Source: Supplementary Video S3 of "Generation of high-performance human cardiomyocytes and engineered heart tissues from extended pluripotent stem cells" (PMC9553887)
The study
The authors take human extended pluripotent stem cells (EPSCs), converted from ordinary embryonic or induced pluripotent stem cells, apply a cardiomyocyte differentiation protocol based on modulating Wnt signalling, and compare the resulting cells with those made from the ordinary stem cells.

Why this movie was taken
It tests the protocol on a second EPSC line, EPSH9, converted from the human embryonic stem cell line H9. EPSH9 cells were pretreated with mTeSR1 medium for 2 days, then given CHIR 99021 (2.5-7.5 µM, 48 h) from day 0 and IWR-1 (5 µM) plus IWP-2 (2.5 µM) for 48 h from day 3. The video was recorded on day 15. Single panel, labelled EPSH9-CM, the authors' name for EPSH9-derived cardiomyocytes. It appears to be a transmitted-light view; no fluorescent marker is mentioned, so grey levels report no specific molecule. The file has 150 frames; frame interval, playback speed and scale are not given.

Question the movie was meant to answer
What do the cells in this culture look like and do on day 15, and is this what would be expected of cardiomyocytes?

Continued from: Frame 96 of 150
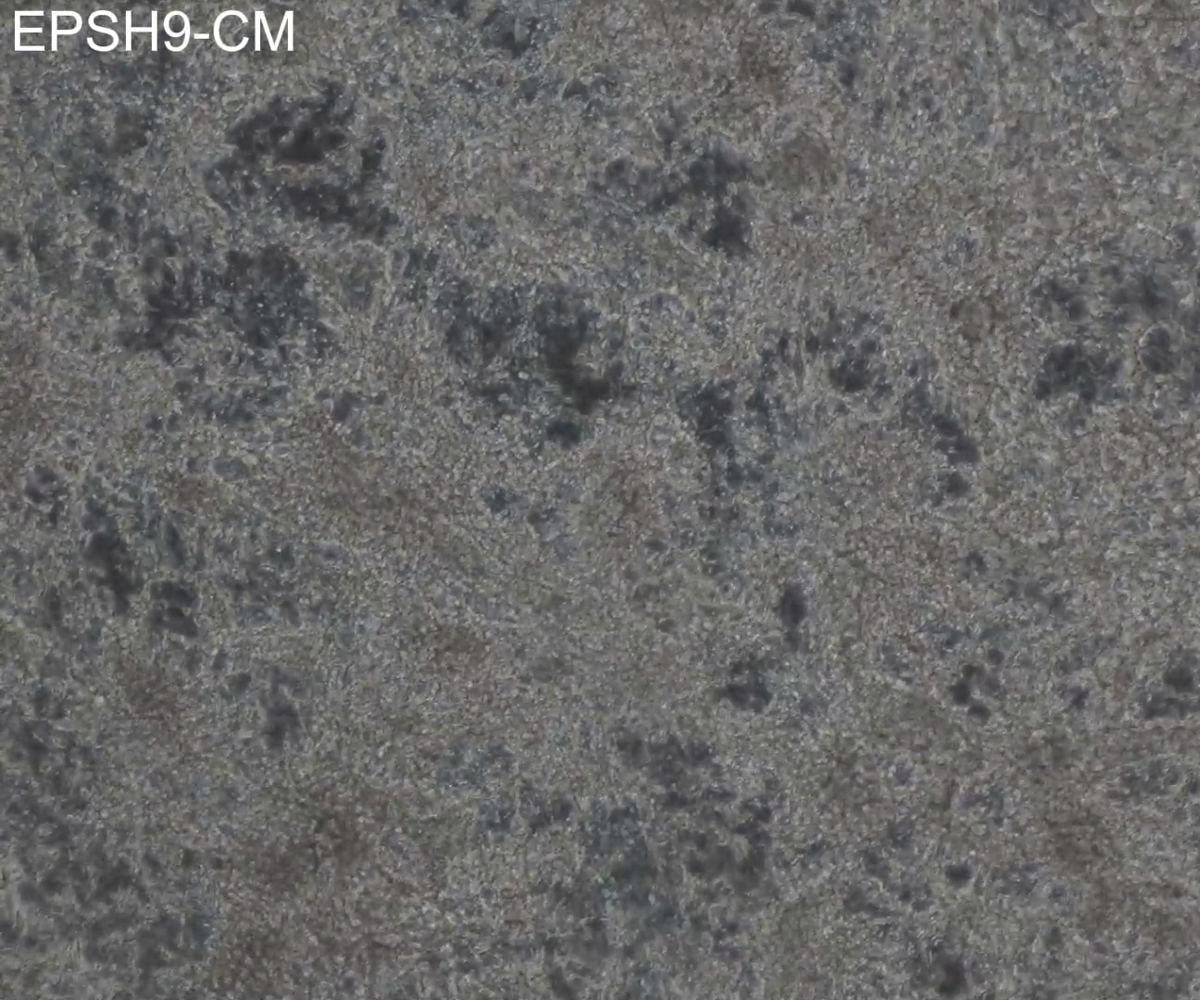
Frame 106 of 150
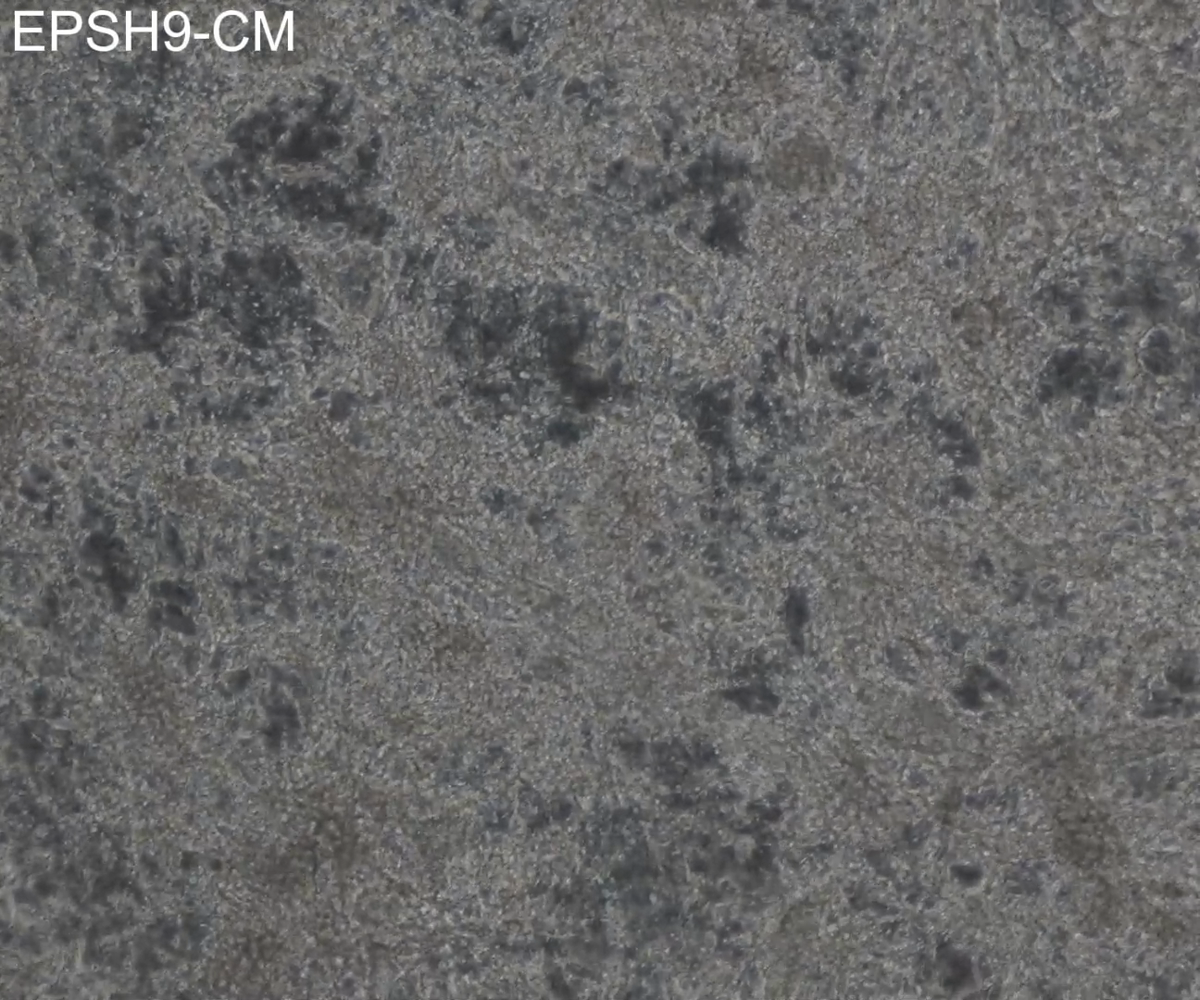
The lower right tissue is contracting for a fifth time, within the predicted range. It shortens slowly at first: the brownish patch extends upward and streaks toward the right edge return from about frame 101, while the dark spots are still largely open at frame 103. The spots close quickly over frames 104 to 106, one to two frames behind the patch, and the elongated clump is only then setting off. A pause followed by a fast rise fits pacemaker cells reaching threshold and a calcium transient engaging cardiomyocyte sarcomeres.

The elongated clump and its lower neighbour move right and down, and the clump near the lower edge moves right, so the pull again converges. The stepwise delay from patch to spots to elongated clump repeats that of the fourth beat and supports shortening that starts in or near the patch and spreads outward.

In the upper centre the round brownish feature sharpens again, while its dark clump rises and then begins to come down. The large upper left clumps drift left, still relaxing, until about frame 104. Five beats now follow one spatial order at roughly steady spacing.

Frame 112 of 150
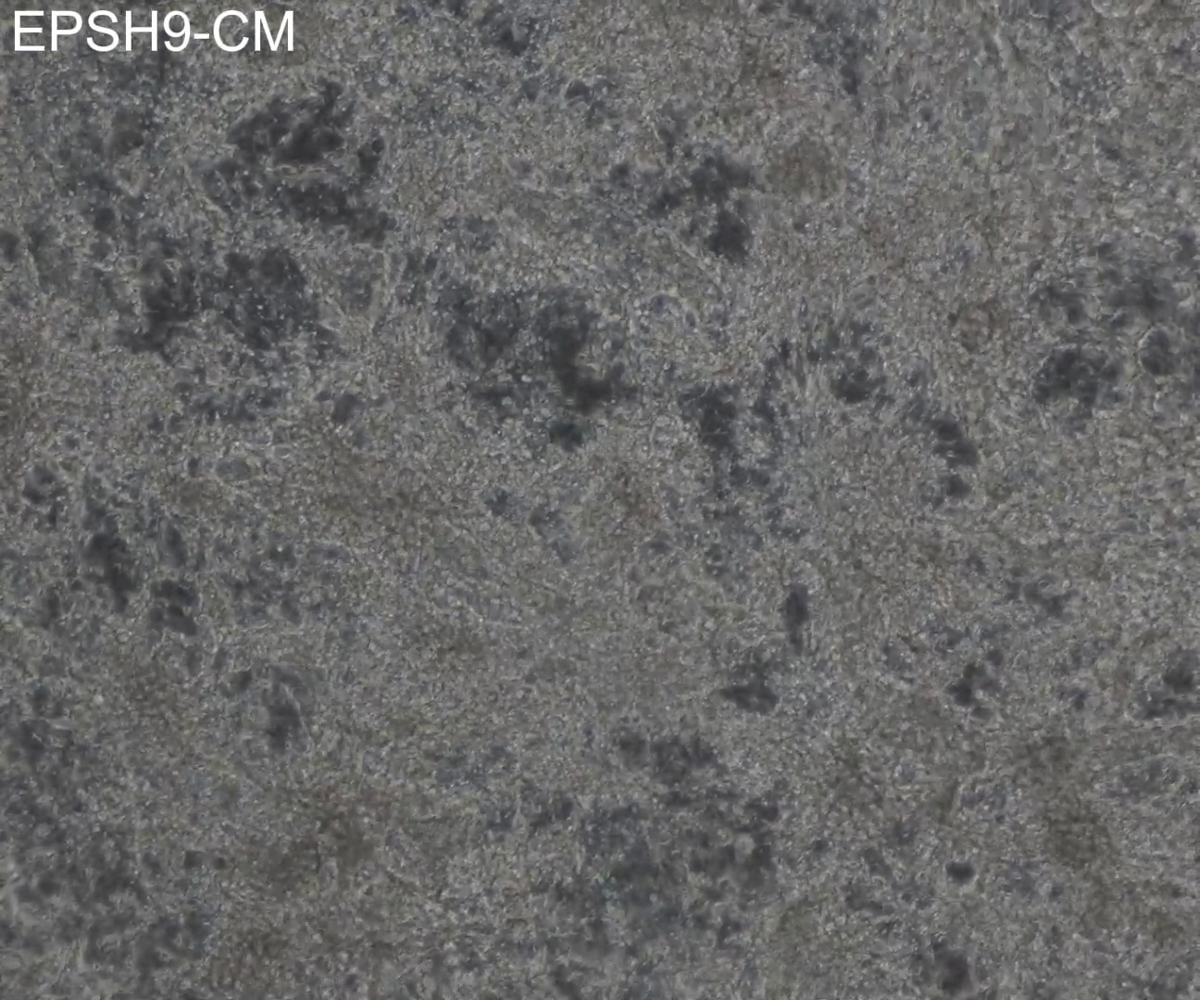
The lower right tissue is relaxing from its fifth contraction as shortening reaches the upper centre and then the left. The compact dark mass opens into separate spots over several frames, the brownish patch becomes diffuse, and the clump near the lower edge slips left. This fits falling calcium and cross-bridge release in cardiomyocytes, about 25 frames after the previous release.

In the upper centre, the dark clump moves down and compacts, the round brownish feature blurs, and the clump beside the pale streaks is drawn down to about frame 110 before turning. Clumps farther right move left, so the two sides approach each other. The large upper left clumps meanwhile start toward the middle. Simple recoil from the lower right pull should carry the upper clumps the other way. Activation that spreads from the lower right into successive cardiomyocyte patches, or separate groups firing in a fixed order, explains the convergence better, although tensed tissue could also shorten passively once the opposing pull ends.

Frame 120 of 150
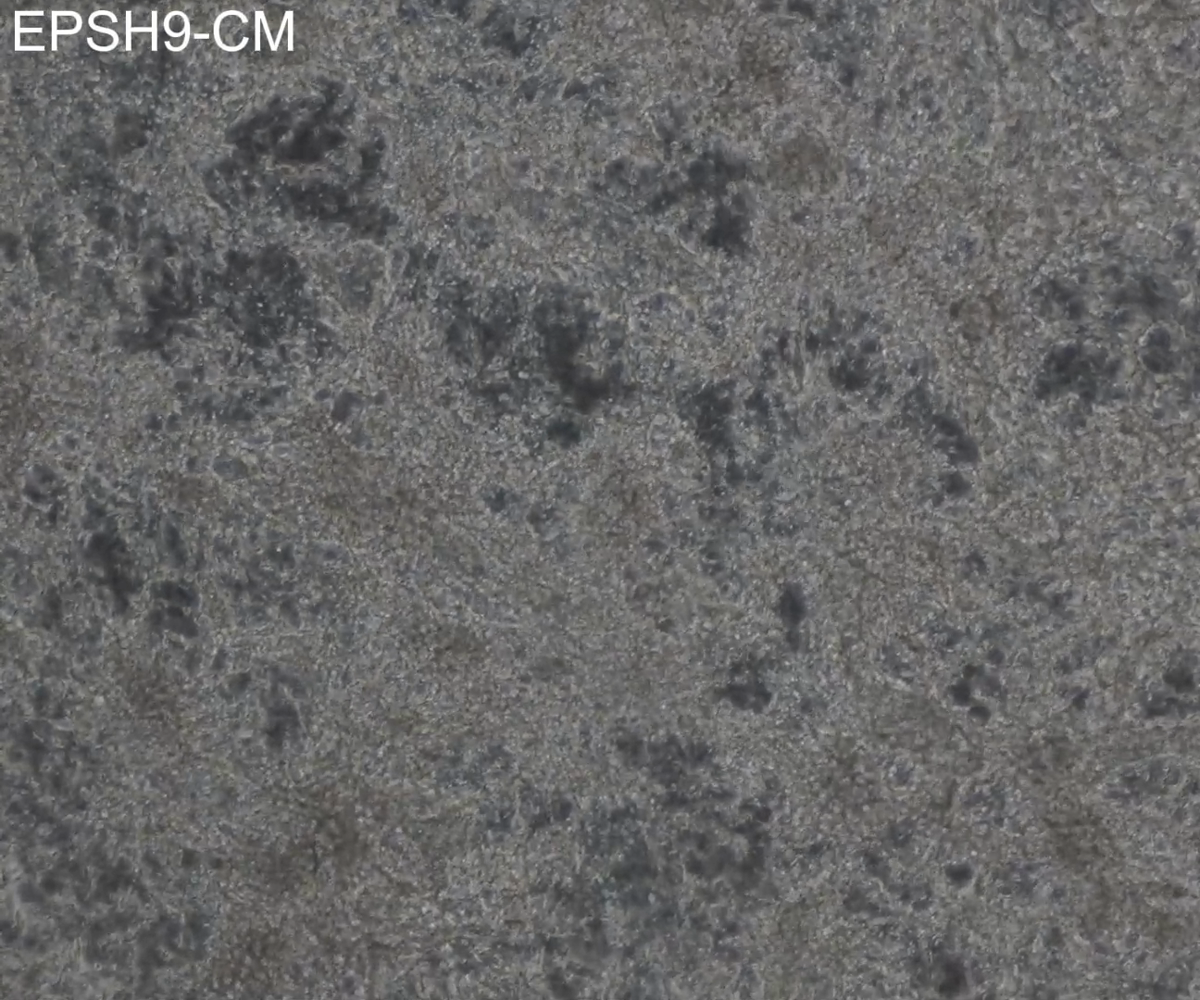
The layer is in the slow tail of its fifth relaxation, and no sixth pull has begun. In the lower right, the dark spots stay open and the brownish patch diffuse, while the elongated clump and its lower neighbour creep left. The movement is gradual, as expected when most cross-bridges have detached and titin, matrix and attached passive cells return stored strain while pacemaker cells approach threshold.

In the upper centre, the dark clump loosens and moves up by about 0.4% of the field width, and the clump beside the pale streaks spreads and moves up about twice as far as the streaks clear. The large upper left clumps are drawn toward the middle until about frame 117 and then turn back, again the last to do so. The upper centre is therefore lengthening while the upper left is still shortening: the layer does not share one uniform recoil but relaxes region by region, in the order in which it contracted. At the recent spacing, shortening should resume within a few frames.

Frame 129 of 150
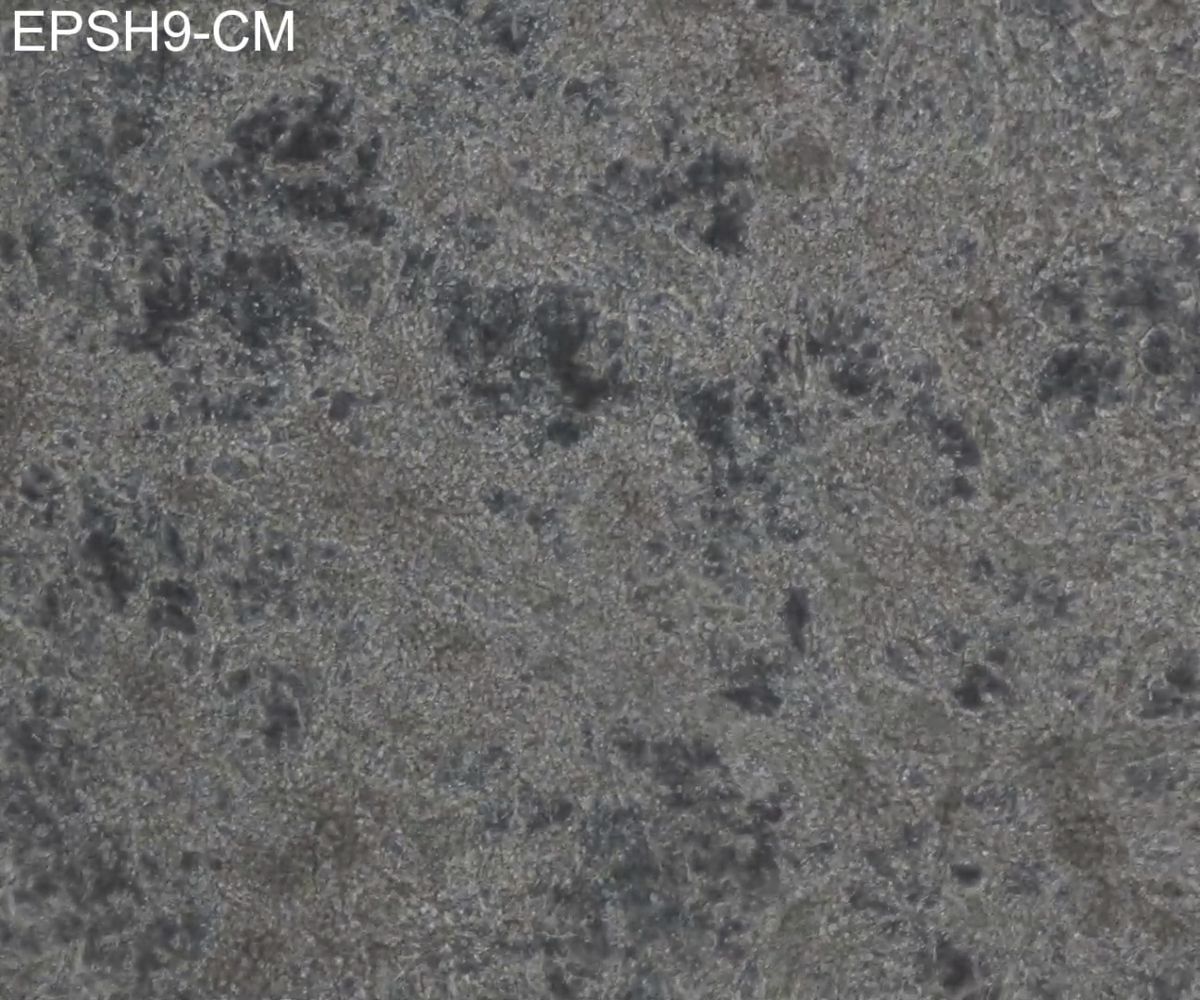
The lower right tissue is contracting for a sixth time. It drifts only slowly until about frame 124. Then the brownish patch darkens and extends upward, the dark spots beside it close, and by frames 128 to 129 those spots form one mass with streaks toward the right edge. Onset falls about 24 frames after the fifth, so the mean is about 23 frames per beat, consistent with cardiomyocyte pacemaker cells repeatedly triggering calcium release and sarcomere shortening.

The elongated clump and its lower neighbour shift right and down mostly in the last few frames, about two frames after the dark spots. The clump near the lower edge moves right. Force may reach outlying cells through compliant junctions and matrix, taking up slack first, or excitation may reach them later; movement alone cannot decide.

The round brownish feature in the upper centre sharpens again. The large upper left clumps drift left, still relaxing from the fifth beat, until about frame 126, so the two ends of the layer are again in opposite phases.

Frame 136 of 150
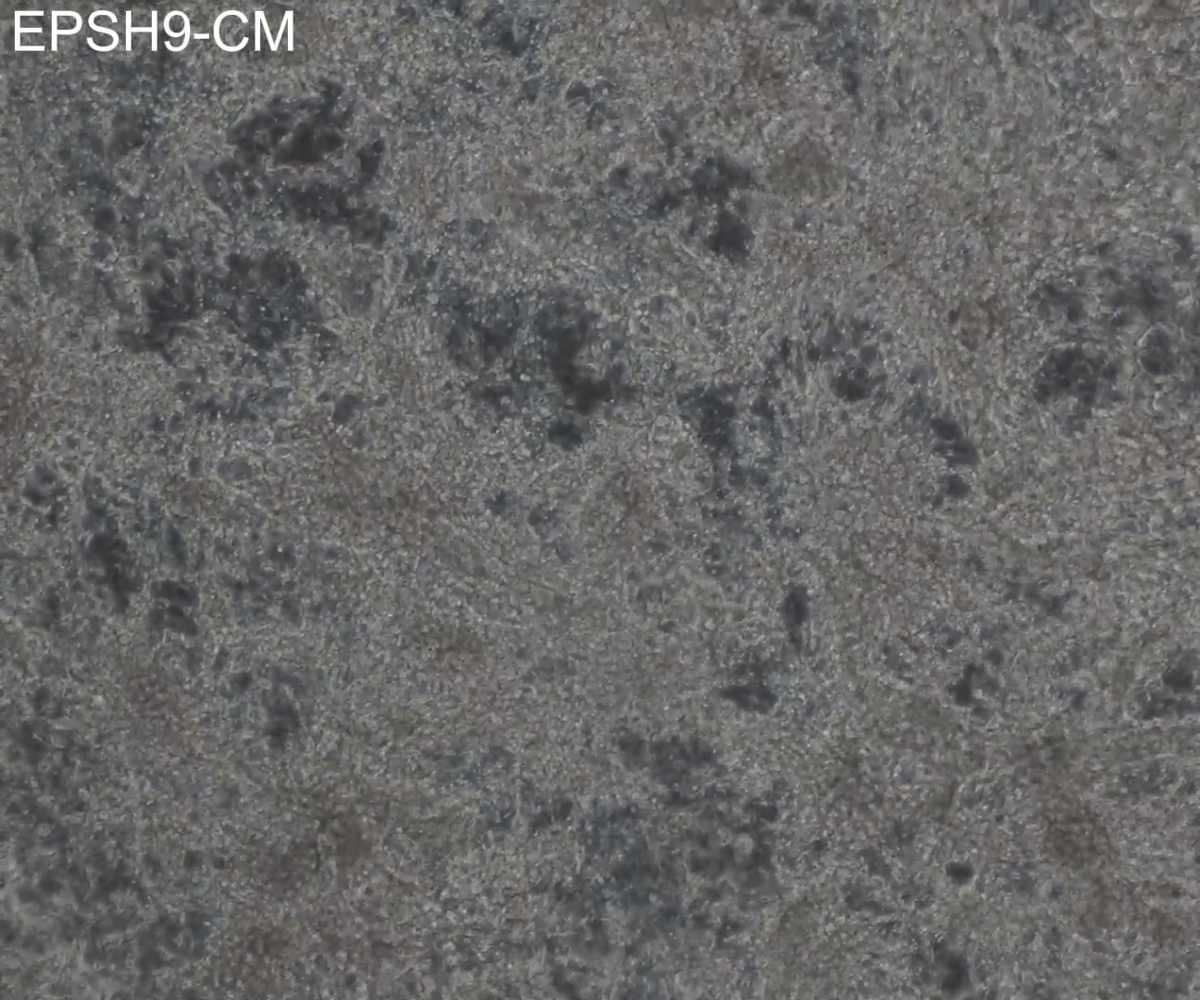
The sixth contraction is releasing in the lower right and passing to the upper centre and left. By about frame 131 the compact dark mass has begun to open, and it then separates into spots as the brownish patch becomes diffuse and the clump near the lower edge slips left. Release comes about 23 frames after the last one, consistent with cardiomyocyte pacemaking and calcium removal at a nearly steady rate.

Over the same frames the upper centre dark clump moves down, the clump beside the pale streaks is drawn down until about frame 133 and then turns back, and the clumps farther right move left. The large upper left clumps then slide right, toward the middle, at least as far as the elongated clump slips back. Recoil from the lower right should carry the upper clumps up, so their inward movement favours contraction arriving later in these regions, through slow conduction or local pacemakers kept in step. Passive shortening of pre-tensed tissue remains possible without a calcium signal.

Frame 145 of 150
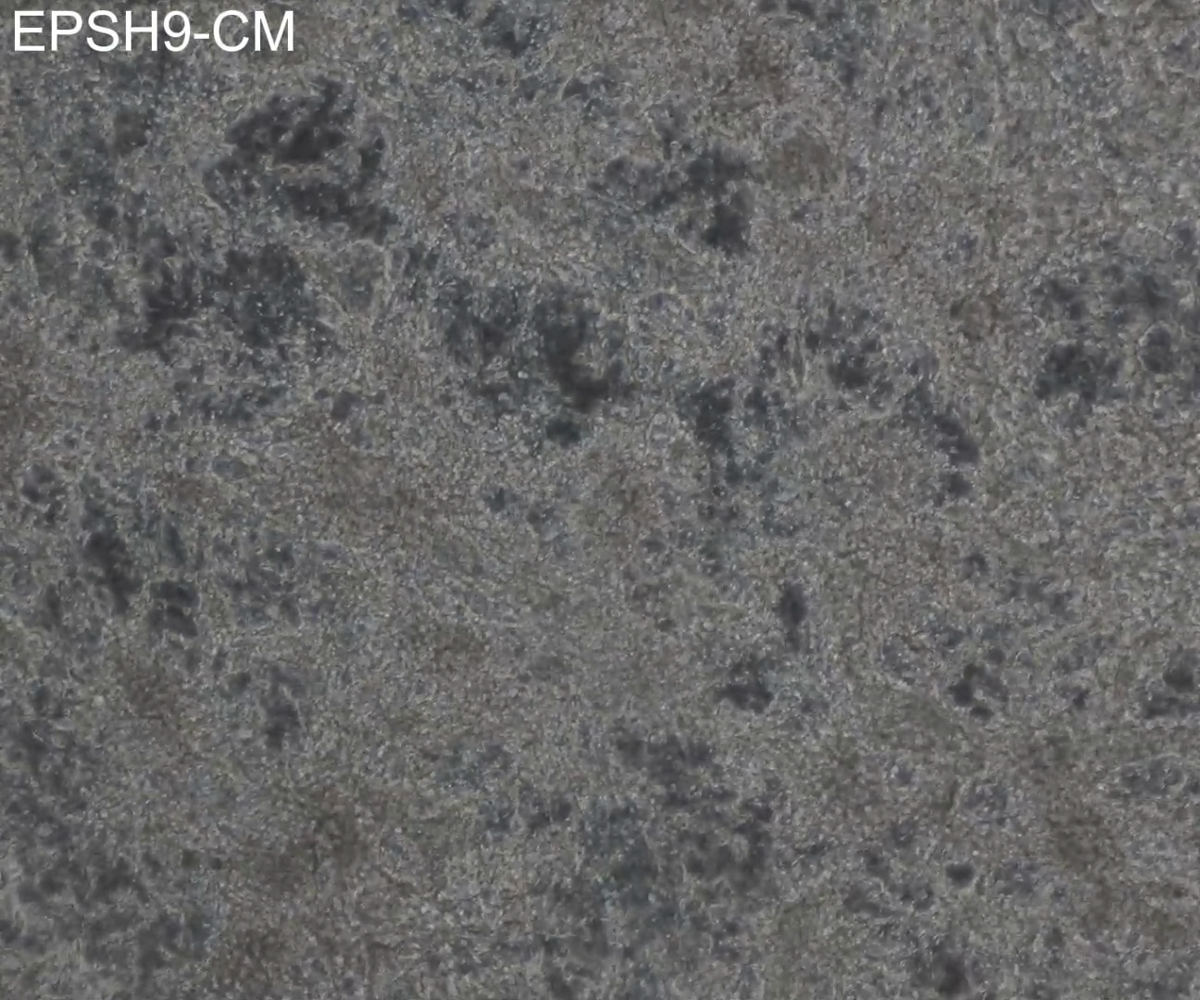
The layer is in the slow tail of its sixth relaxation, and no seventh pull has begun. The clump beside the pale streaks spreads and moves up while the spindle-like streaks clear, and the upper dark clump loosens and moves up. The large upper left clumps are drawn toward the middle until about frame 139 and then return. In the lower right, the brownish patch stays diffuse and the elongated clump creeps left and up. The order fits cross-bridges detaching region by region, with elastic recoil following.

The round brownish feature regains definition before any new lower right pull, so my earlier link between its sharpening and that pull was too strict; it probably also follows local relaxation.

Six reversible contractions about 23 frames apart, each sweeping from lower right to upper left, are what spontaneously beating cardiomyocytes would produce, so the EPSH9 culture very likely contains functional ones, mechanically linked across the field. Electrical coupling, cardiomyocyte purity, subtype, maturity and beat rate remain unknown without markers or a time scale.

